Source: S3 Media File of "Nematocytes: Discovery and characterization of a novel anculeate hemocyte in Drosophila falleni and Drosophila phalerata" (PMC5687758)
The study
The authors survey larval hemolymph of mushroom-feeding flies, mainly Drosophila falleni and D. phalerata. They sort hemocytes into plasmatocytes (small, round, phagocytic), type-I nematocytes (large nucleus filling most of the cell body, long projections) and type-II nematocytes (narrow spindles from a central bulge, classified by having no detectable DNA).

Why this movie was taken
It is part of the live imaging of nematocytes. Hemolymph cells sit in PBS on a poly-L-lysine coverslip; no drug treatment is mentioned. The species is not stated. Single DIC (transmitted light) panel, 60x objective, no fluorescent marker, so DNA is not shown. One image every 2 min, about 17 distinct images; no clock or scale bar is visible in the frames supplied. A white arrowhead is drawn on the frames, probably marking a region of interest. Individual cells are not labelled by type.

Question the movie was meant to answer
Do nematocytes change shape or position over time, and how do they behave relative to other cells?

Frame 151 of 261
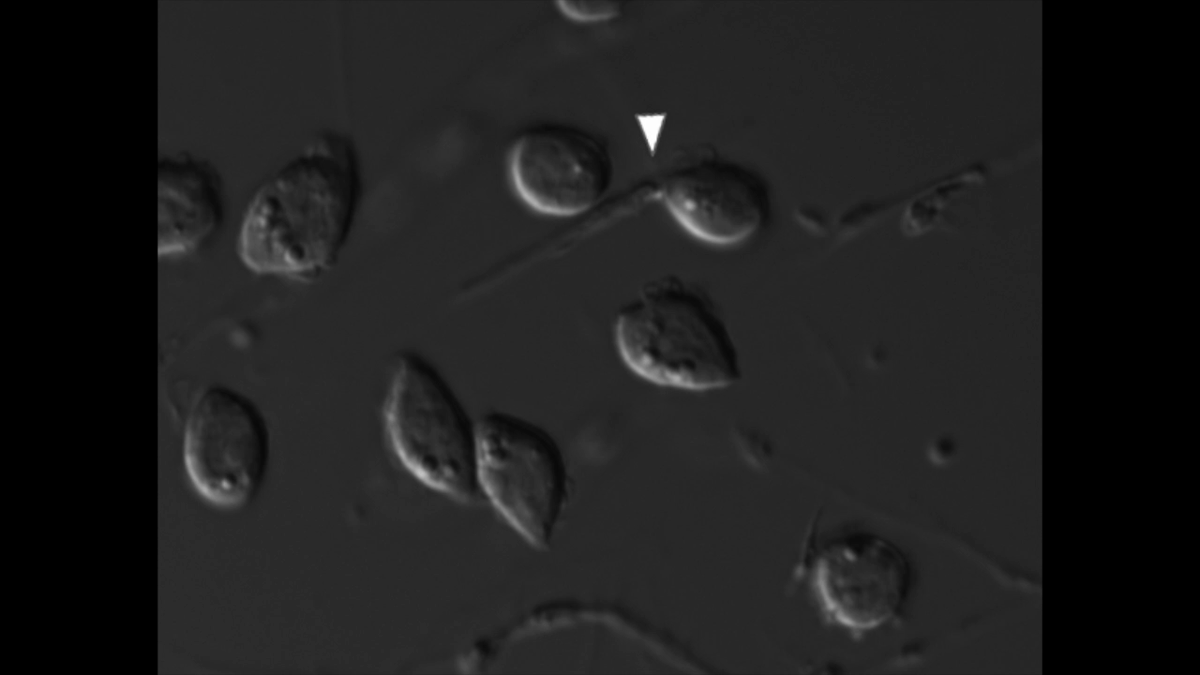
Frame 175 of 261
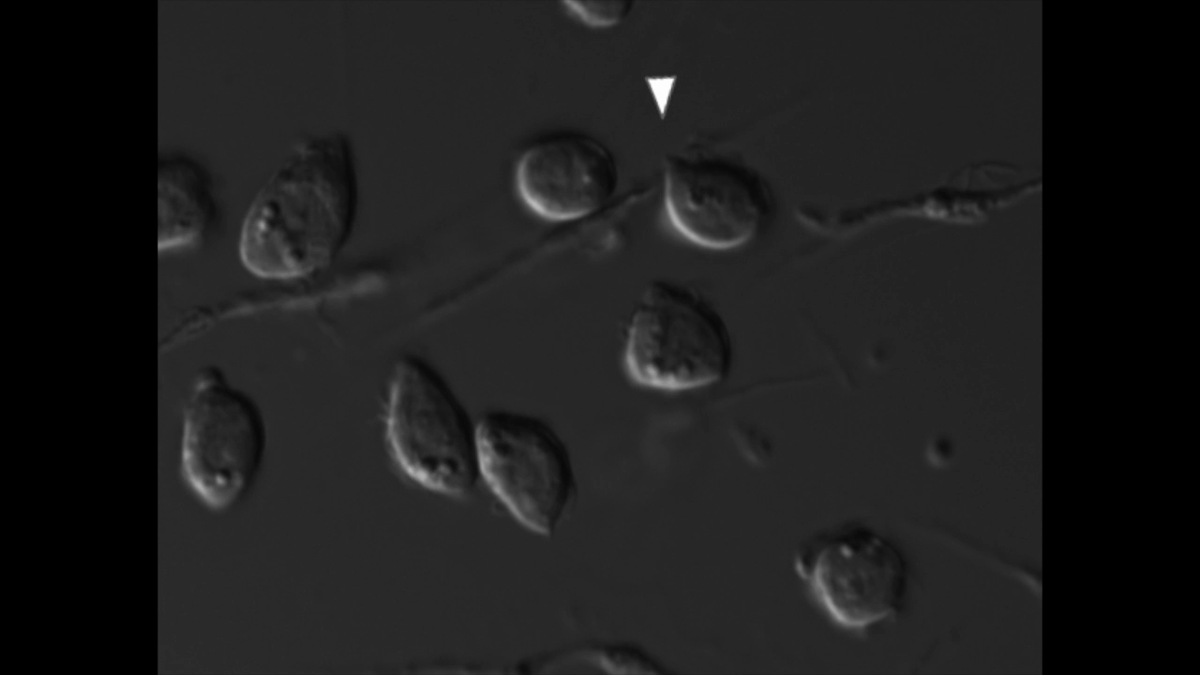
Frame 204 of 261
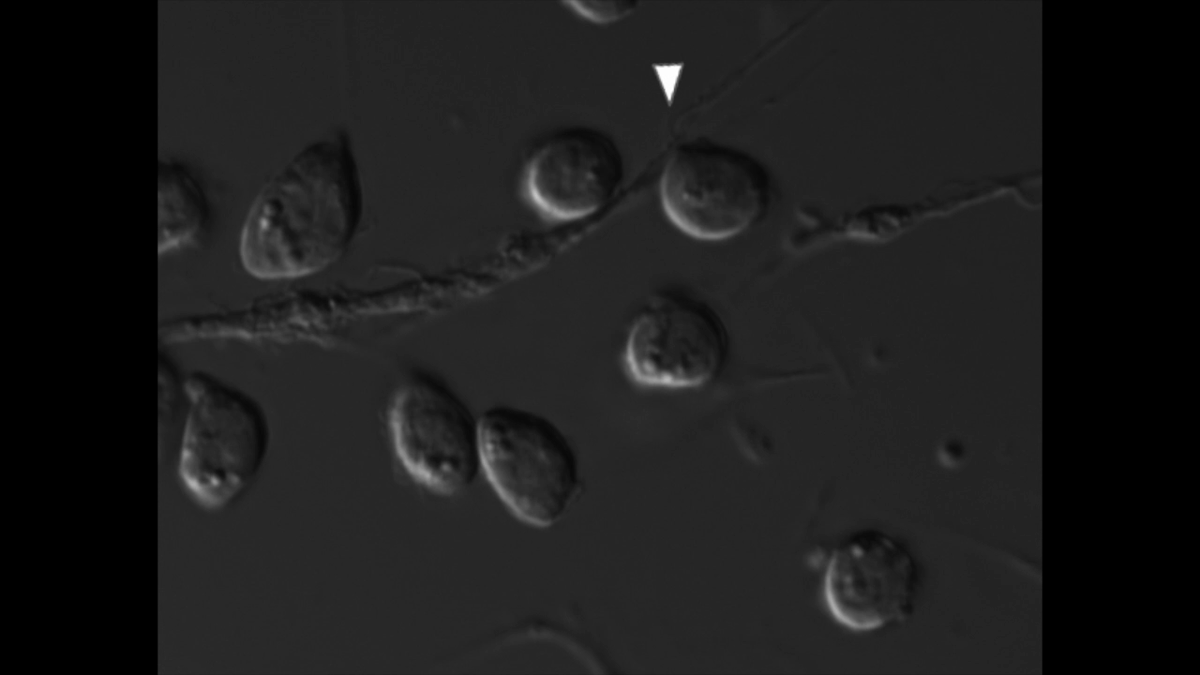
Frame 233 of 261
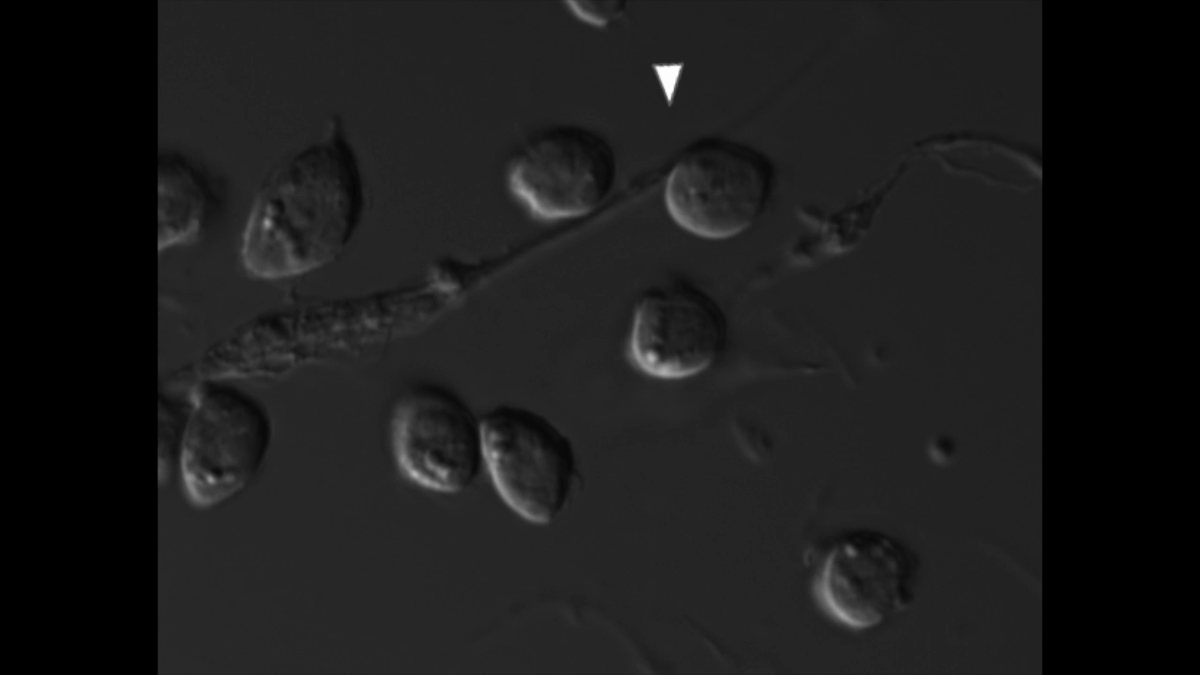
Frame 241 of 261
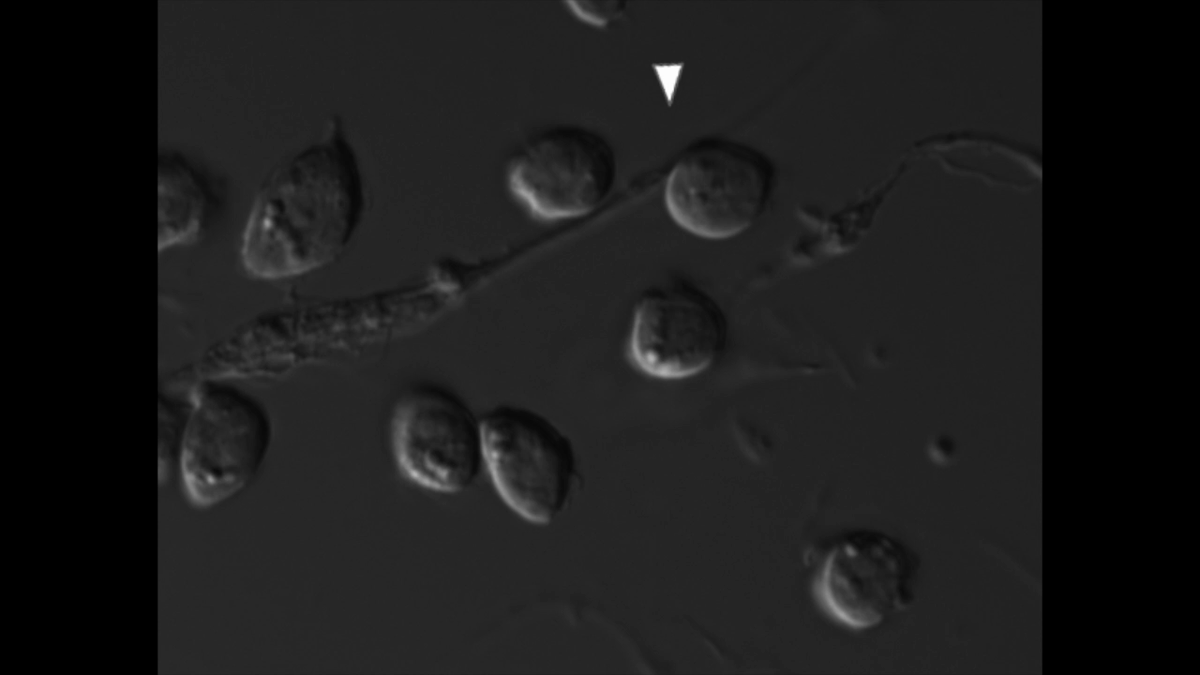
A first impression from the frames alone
Rough cellular material advances along a pre-existing straight strand, then withdraws and leaves the strand in place. Seen: at 175 a blunt-ended thread lies beneath the large cell. At 204 a thick rough cable reaches the round cell. At 233 the bulk is back by about one round-cell diameter, ending in a knob, and a smooth strand passes both cells on nearly its earlier line. Inference: one nematocyte may use another as a track, sliding out and contracting back. Alternatives are one cell moving its own contents or folded membrane, passive drift, or another cell settling into focus. Cell-on-cell sliding with reversal is not explained by the background. At 2 min sampling, the identity of the material between images is not certain.

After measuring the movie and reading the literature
Blood cell lies along thread, then shortens
In one filmed case, a long, rough fly blood cell comes to lie along a thread that was already there, and two minutes later its bulky part has pulled back while a smooth strand still spans the gap; the cell may simply have shortened onto its own stalk, and use of the thread as a rail is not shown.

Nematocytes are long, thread-bearing blood cells of some fruit flies. The first reader saw rough material advance along a thread and withdraw, leaving the thread, and asked whether one cell uses another as a track. What cannot be tested comes first: there are no membrane or DNA labels, no inhibitor or fixed control, and two minutes between images. Cause and cell type are therefore inferred.

The sequence is real, but it is one event in three images, in one of three movies. The file contains nine distinct pictures, each held for about 29 frames; the event is 12', 14' and 16' of Fig 7. A straight thread is present beforehand. At 12' a blunt process, partly out of focus, lies 60-80 pixels to one side. At 14' a rough cable lies on the thread, and texture along the line rises from 0.5-0.8 to 3.1-5.1. At 16' the far part is smooth again (0.7-1.3) and the rough part ends in a knob. The pull-back is about 7 um, safe range 4.5-8.

The track reading goes further than the pictures. The cable is beside the thread in one image and on it in the next; it is never seen part-way along. The strand keeps its line within alignment error, but its contrast rises in four of four places while fixed debris does not. I think a second cell lay down on the thread and then shortened, leaving its slender process together with the old thread. Evidence against certainty: the contrast could rise from a change of focus or tension, a thin thread beyond the gap is already present at 12', and the area comparison is rough. Fusion followed by flow within one joined cell is a serious rival, as is passive settling for the approach.

Both other movies show cells coming to lie along strands, in S2 from the side, but neither shows a clean advance and withdrawal. S1 has one bulge that comes and goes inside a cable. The paper says in general that these cells grow, shrink, extend, retract and connect, and shows joined cells by SEM. It prints these panels without describing the cable. Related work reports motile, fusing giant hemocytes. What remains new is only the description of one case.

One caution follows. Fig 7 says the budded cell keeps moving after T12. In this movie, much of the change near the arrowhead at 14'-16' comes with the arrival of other material, so those two panels are weak evidence of movement by the bud itself.

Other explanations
(a) True cell-on-cell sliding with the old thread as a track: about 0.12. For: material ends on the thread's line and the line is kept within registration error. Against: it begins 60-80 px off the line and out of focus; no image shows it part-way along the line; in S2 the joining is sideways.
(b) Fusion with the older thread, then contents flowing back and forth inside one joined cell: about 0.18. For: smooth continuity from knob to strand at 247; S1 shows 1 bulge that comes and goes within a cable; fusion is reported in related flies. Against: faint separate tail at 218. Not excluded.
(c) Passive drift or settling for the whole event: about 0.13. For: out-of-focus front at 190. Probably part of the approach. It does not easily give a shortened, wider body with a knob while debris stays within 3 px.
(d) Splicing, display scaling or stage drift: below 0.02. Fig 7 prints the same three panels; background dims only from 38.1 to 35.5 grey levels between 190 and 247.

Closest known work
Nearest: PMC5687758 (source; opened by keyword): the same event is printed, and extension, retraction and joining are stated in general. What is left as new is only the description of this one case: a rough body lying on another thread and pulling back about 7 um within 2 min.
PMC10768004 (opened by keyword): Zaprionus indianus giant hemocytes, including nematocytes and anucleated fragments, are highly motile and fuse, with filmed shape change; no movement along a strand in the passages read.
PMC11011451 (opened by keyword): network of elongated cells and anucleated fragments forming syncytia by homotypic fusion in related flies, which favours rival (b); no filmed case in the passages read.
PMC4479215 (opened by keyword): dense actin along the full length of Z. indianus nematocyte projections, a possible basis for contraction; no live imaging in the passages read.
PMC6889498 (seen in search only, not opened): cricket granulocytes with sticky nets.

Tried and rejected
Drift from the vacuolated cell and a right-hand speck: not used, as the cell changes shape and the speck patch gave inconsistent shifts. A whole-band texture measure was contaminated by neighbours and replaced by a narrow band with an off-strand control. Body area kept only as weak support. The offset of the strand from its old line is not used as evidence, being within registration error. Ridge positions at s=280-400 px discarded where round cells overlap. In image 102 the strand is contaminated by the neighbouring cell in 2 of 4 bins (11.2, 15.1), so comparison is with 190. Searches for cells using another cell's process as a track found nothing close, which is weak given a title and abstract search.

